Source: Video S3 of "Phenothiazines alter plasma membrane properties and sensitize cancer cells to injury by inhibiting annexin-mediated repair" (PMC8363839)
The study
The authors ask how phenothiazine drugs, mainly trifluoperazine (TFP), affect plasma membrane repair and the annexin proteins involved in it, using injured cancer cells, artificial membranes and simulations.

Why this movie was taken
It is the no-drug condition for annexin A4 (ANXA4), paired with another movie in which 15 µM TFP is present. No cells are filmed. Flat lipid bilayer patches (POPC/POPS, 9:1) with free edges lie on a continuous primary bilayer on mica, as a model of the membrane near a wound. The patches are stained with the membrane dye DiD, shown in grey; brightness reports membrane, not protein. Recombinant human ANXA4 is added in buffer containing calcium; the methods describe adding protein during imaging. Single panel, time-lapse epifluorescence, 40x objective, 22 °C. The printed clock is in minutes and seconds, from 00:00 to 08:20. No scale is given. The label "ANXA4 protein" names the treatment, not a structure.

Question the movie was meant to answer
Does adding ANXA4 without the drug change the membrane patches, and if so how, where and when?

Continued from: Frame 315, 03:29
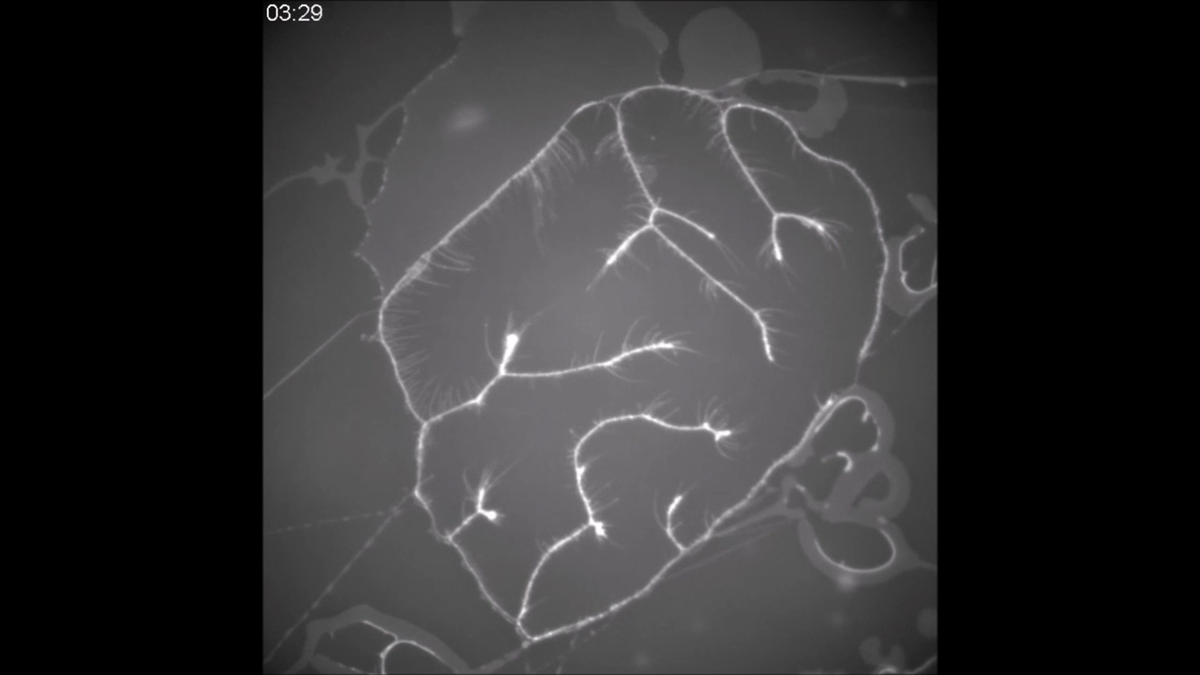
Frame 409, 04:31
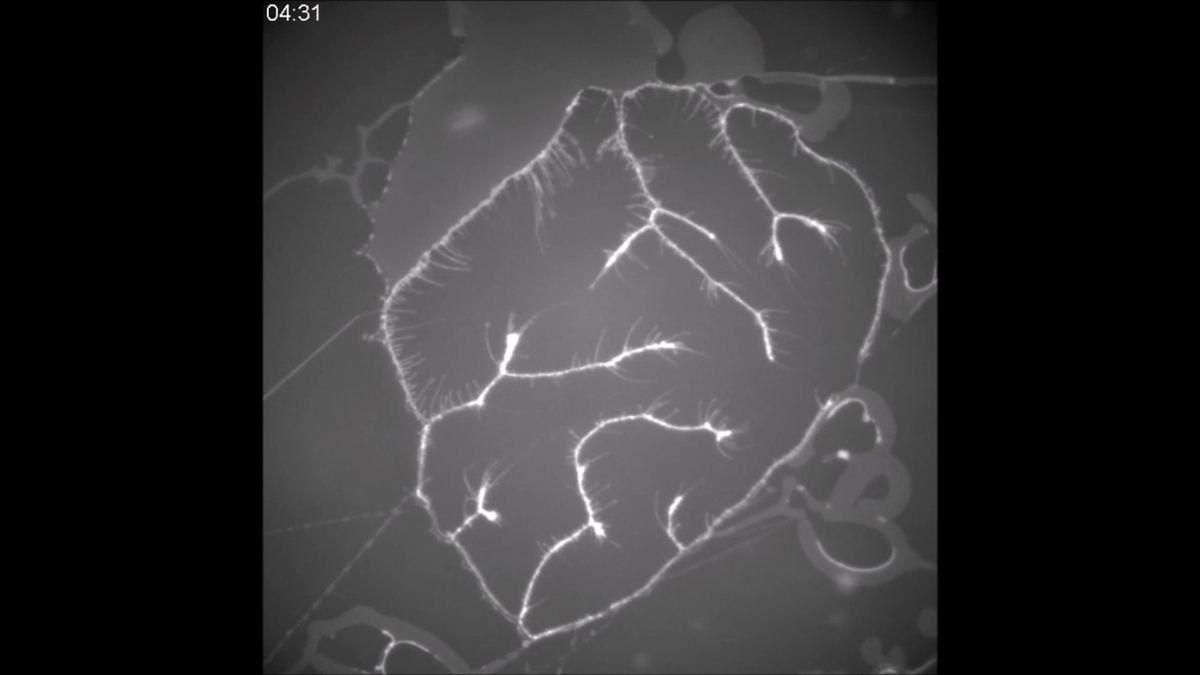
The rolled network has largely stalled: after the fast phase, a minute brings only slow tightening and local failures. The main DiD-rich ridges stay anchored around bared primary bilayer, which shows no peeling. Free roll ends still shorten: a hook in the lobed patch compacts into a bulb by about 04:00, and a loose end in the lower corner patch pulls back. This supports residual tension along the rolls.

The remaining flat sheet keeps shrinking slightly, from its outer edge and at the upper corner, where the boundary cord squares off and becomes thicker and more beaded. Bound ANXA4 may still be bending that membrane, with the cord resisting. Beside the upper strand, a spot that was already faintly dark at 03:29 opens into a clear hole by about 04:00 and keeps growing, while the larger opening in the neighbouring patch reaches the same strand by about 04:21. Late failure is therefore still possible, again at a junction.

Tethers persist, and a faint thread now links two roll stubs, so not all the ends I called broken may be fully separated. The round upper patch remains flat.

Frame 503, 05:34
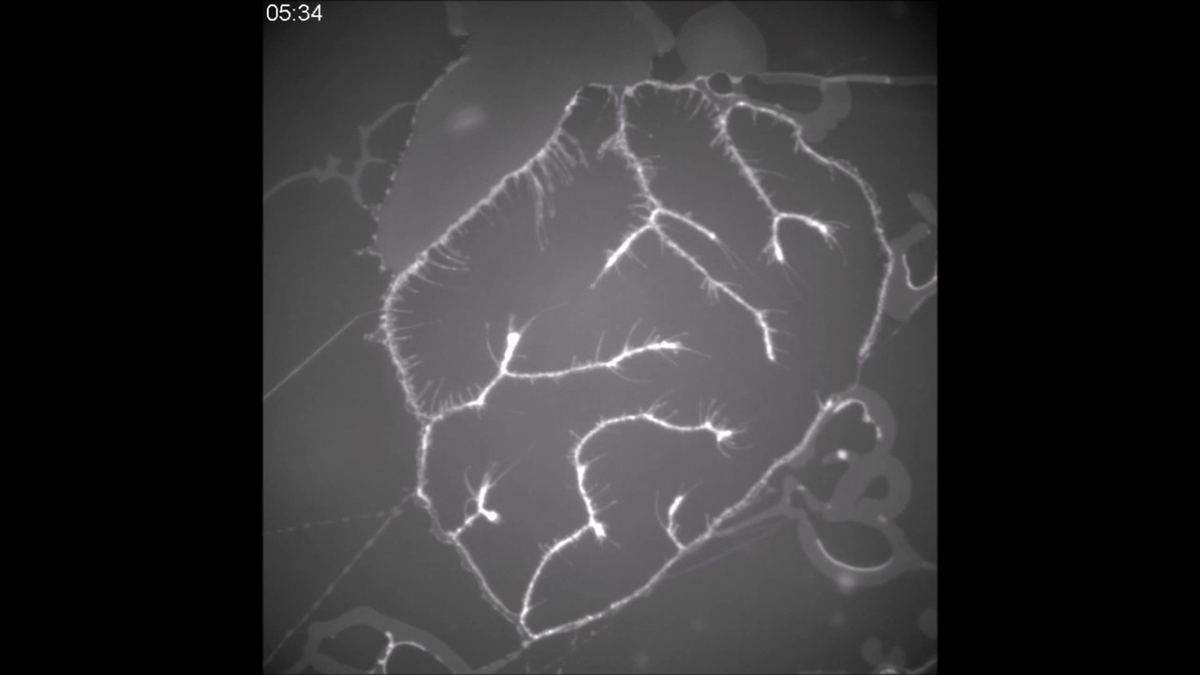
The system is now in a slow, edge-by-edge phase, with most rolled membrane anchored and only the remaining flat sheet still yielding. Its outer edge creeps inward gradually, pulling clear of the neighbouring strands and shortening the sheet's narrow tip beside the thick tube. The edge stays finely beaded instead of building a broad roll, so repeated pinning points may hold back any bending by ANXA4. The tube still stops peeling from its cleared side, but beside the tip it is drawn slightly toward the sheet, so it is a yielding boundary under tension rather than a fixed wall.

Near the shrinking tip, DiD in the sheet also rises by about 6% while bared primary bilayer stays steady. Because the primary bilayer supplies most of that signal, the second layer's own share grows more. Dye or membrane is probably being concentrated there, perhaps by folding or layering too fine to resolve.

At the upper strand the hole becomes larger and rounder and bulges across the strand's line, leaving a narrow bridge to the neighbouring patch's opening. Rounding fits edge tension acting alongside any annexin-driven bending. A small flat remnant beside an inner ridge stays flat, so not every free edge rolls even after the front has passed.

The main ridges, bulbs and most tethers persist, so rolling shows no sign of reversing, and the round upper patch remains unrolled.

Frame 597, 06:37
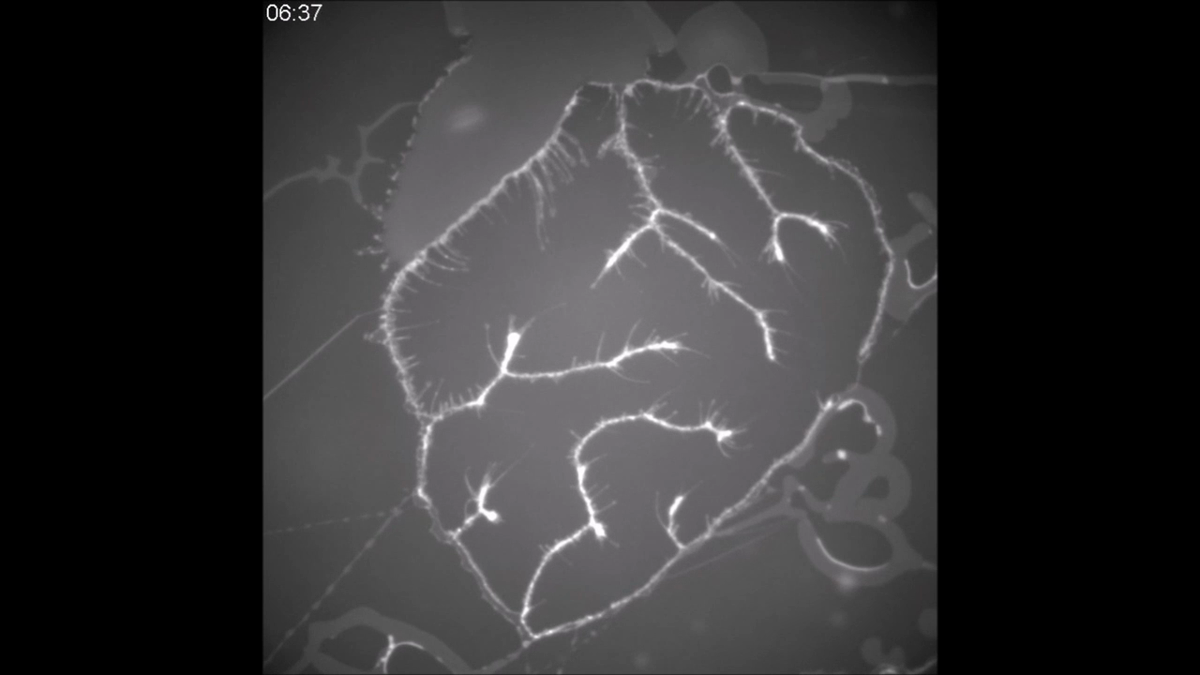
The system is close to arrest, and only the remaining flat sheet still gives up membrane, slowly and without a burst. Its outer edge creeps inward over the minute, most clearly at the narrow tip beside the thick tube. The beads once on that edge now lie partly outside it as dots and short spurs, so small spots probably stay stuck to the primary bilayer while membrane between them withdraws. This supports pinning as the brake. Bound ANXA4 bending the rim could supply the pull, but edge tension alone could contribute at this speed. DiD near the tip rises by another 5% or so as the sheet shortens, with bared primary bilayer unchanged, so the withdrawing membrane or its dye still seems to collect in the sheet instead of in a visible roll.

The larger hole at the upper junction widens a little and is more sharply outlined, consistent with membrane collecting at its rim.

The main ridges, bulbs and long tethers hardly move, so the rolled state is stable rather than relaxing back. The tube still blocks peeling from its cleared side, and the round upper patch stays unrolled. DiD cannot show whether ANXA4 is still accumulating.

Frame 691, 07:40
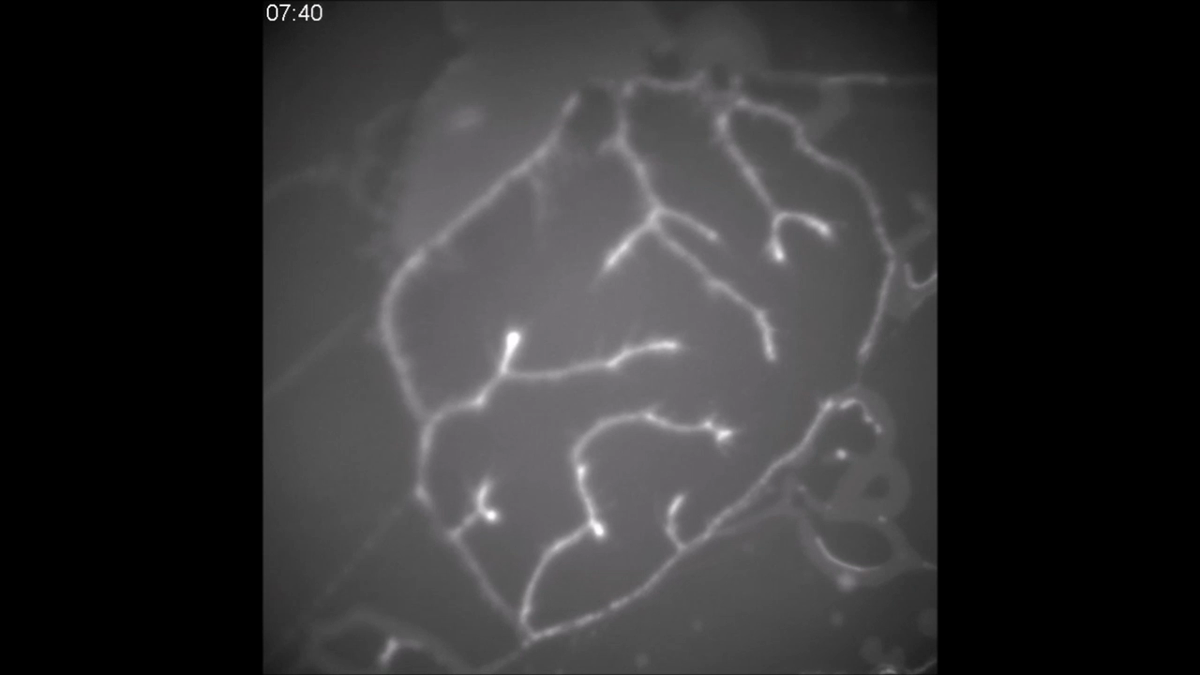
The rolled membrane has nearly arrested. Until about 07:09 the main DiD-rich ridges, bulbs and tethers hold their positions and the thick tube still blocks peeling, but the last free edges have not quite stopped: the remaining flat sheet withdraws slightly further from its stuck dots, and the larger hole at the upper junction bulges a little more. Rolling has probably come close to a balance: any bending by bound ANXA4 is opposed by pinning points and the tube boundary, and little flat membrane with a free edge is left to peel.

The apparent smoothing afterwards is focus loss, abrupt by 07:20 and uneven across the field, so the fading tethers and thicker ridges should not be read as tether retraction or further rolling. Through the blur, the branch points, roll ends and bulbs stay where they were, so the network neither unrolls nor collapses. That persistence fits a roll stabilised by bound protein, adhesion or both, but DiD cannot separate them. Fine edge creep and any further widening of the hole can no longer be judged.

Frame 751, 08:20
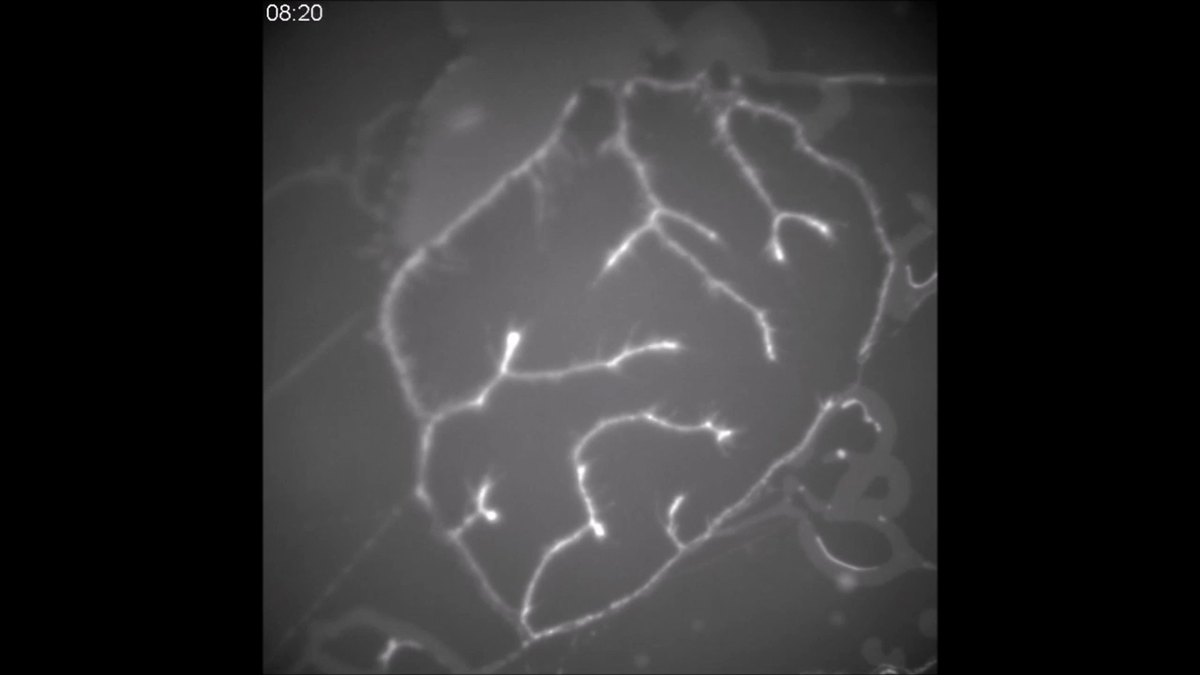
The rolled membrane stays arrested to the end of the recording: as focus gradually returns, the main ridges, branch points and bulbs occupy the same places as before. Fine tethers reappear beside the rolls and along the thick tube, confirming that they had blurred rather than retracted. The remaining flat sheet keeps its beaded outer edge with stuck dots just outside it, and the holes at the upper junction show no clear further widening. Any bending by ANXA4 is therefore probably balanced by adhesion, pinning and the tube boundary. The round upper patch is still flat, and the primary bilayer remains unpeeled.

Overall, the patches lay flat for about two minutes, failed at weak junctions and free edges, rolled mostly within a minute, then settled into a stable network. This fits ANXA4 rolling membrane without TFP, but DiD does not show the protein, and this movie alone has no protein-free control.

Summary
The patches are second bilayers held flat on a continuous primary bilayer, with free edges modelling a wound rim. Calcium lets ANXA4 bind POPS; in other work its trimers make patches roll up from such edges (PMC5696365). From 00:00 to about 02:00 adhesion holds the patches essentially flat. A field-wide brightening from 00:57, followed by movement of a lipid strand, probably marks a disturbance such as the protein addition. By 02:07 the lobed patch parts along seams, and by about 02:20 strands bead, borders roughen and a slit opens at the large patch's rim. Rolling starts in the lobed patch at about 02:28 and takes off from the slit at about 02:34. The front makes half of its advance by 02:51, as lobes whose rolled membrane gathers into DiD-rich branched ridges, and is essentially finished by about 03:22. A thick tube stops it, leaving one flat sheet whose edge then creeps slowly. The network is nearly arrested by about 07:09 and persists through a focus loss to 08:20. Delayed onset then fast spread fits the published picture: protein needs a minute or more to diffuse down (PMC6037701), then bending overcomes adhesion.

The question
Yes: without TFP the patches change strongly, rolling into stable branched networks. Change begins at weak junctions and near free edges, spreads through most patches, and leaves the primary bilayer unpeeled. The flat frames at 00:00 and 00:56 set the baseline; 02:51 shows the advancing front, and 05:34 and 08:20 the lasting network. The movie answers where and when clearly, but attribution to ANXA4 only partly. DiD does not show protein, and there is no protein-free control here. The addition is unmarked; if it was the disturbance near 00:57, the lag to the first seams is about a minute. Other work supports ANXA4 as the cause: rolling is compromised without POPS, without calcium or with calcium-binding mutants, and trimer-deficient protein rolls about ten times more slowly (PMC5696365). In the paired TFP movie no such rolls or branched ridges form in nearly ten minutes, though one small patch crumples; that is a single comparison.

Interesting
Several smaller patches open from inside and keep a flat outer band to the end (lobed patch, 02:51 to 08:20). Their original rims may be pinned, perhaps by protein bridging the two bilayers. The bands are clear; the cause is a guess. Labelled ANXA4, or varied POPS, would test it.

The thin lipid tubes turn beaded from about 02:15, before the first roll. Protein binding could change their curvature or tension, making them an early binding reporter. I am confident of the beading and moderately of its link to ANXA4. Labelled protein and a calcium-free control would test it.

Rolling stops at the thick tube, and the round upper patch never visibly rolls. Local adhesion, layering or a lack of weak start sites may decide which membrane yields. The large patch's bared area goes from a tenth to nine tenths of its final value in about half a minute, against reports of whole patches rolling within 5 seconds (PMC5696365), so size, pinning or protein dose may set the pace. Cutting a hole in a resistant patch by laser would test for a missing start site.

The surviving sheet brightens by about 15% near its tip between 03:29 and 07:07 as it shrinks, while bared primary bilayer changes by only about 2%. The rise is clear; whether it is dye enrichment or hidden layering is unknown. Atomic force microscopy, or a second membrane dye, could tell.

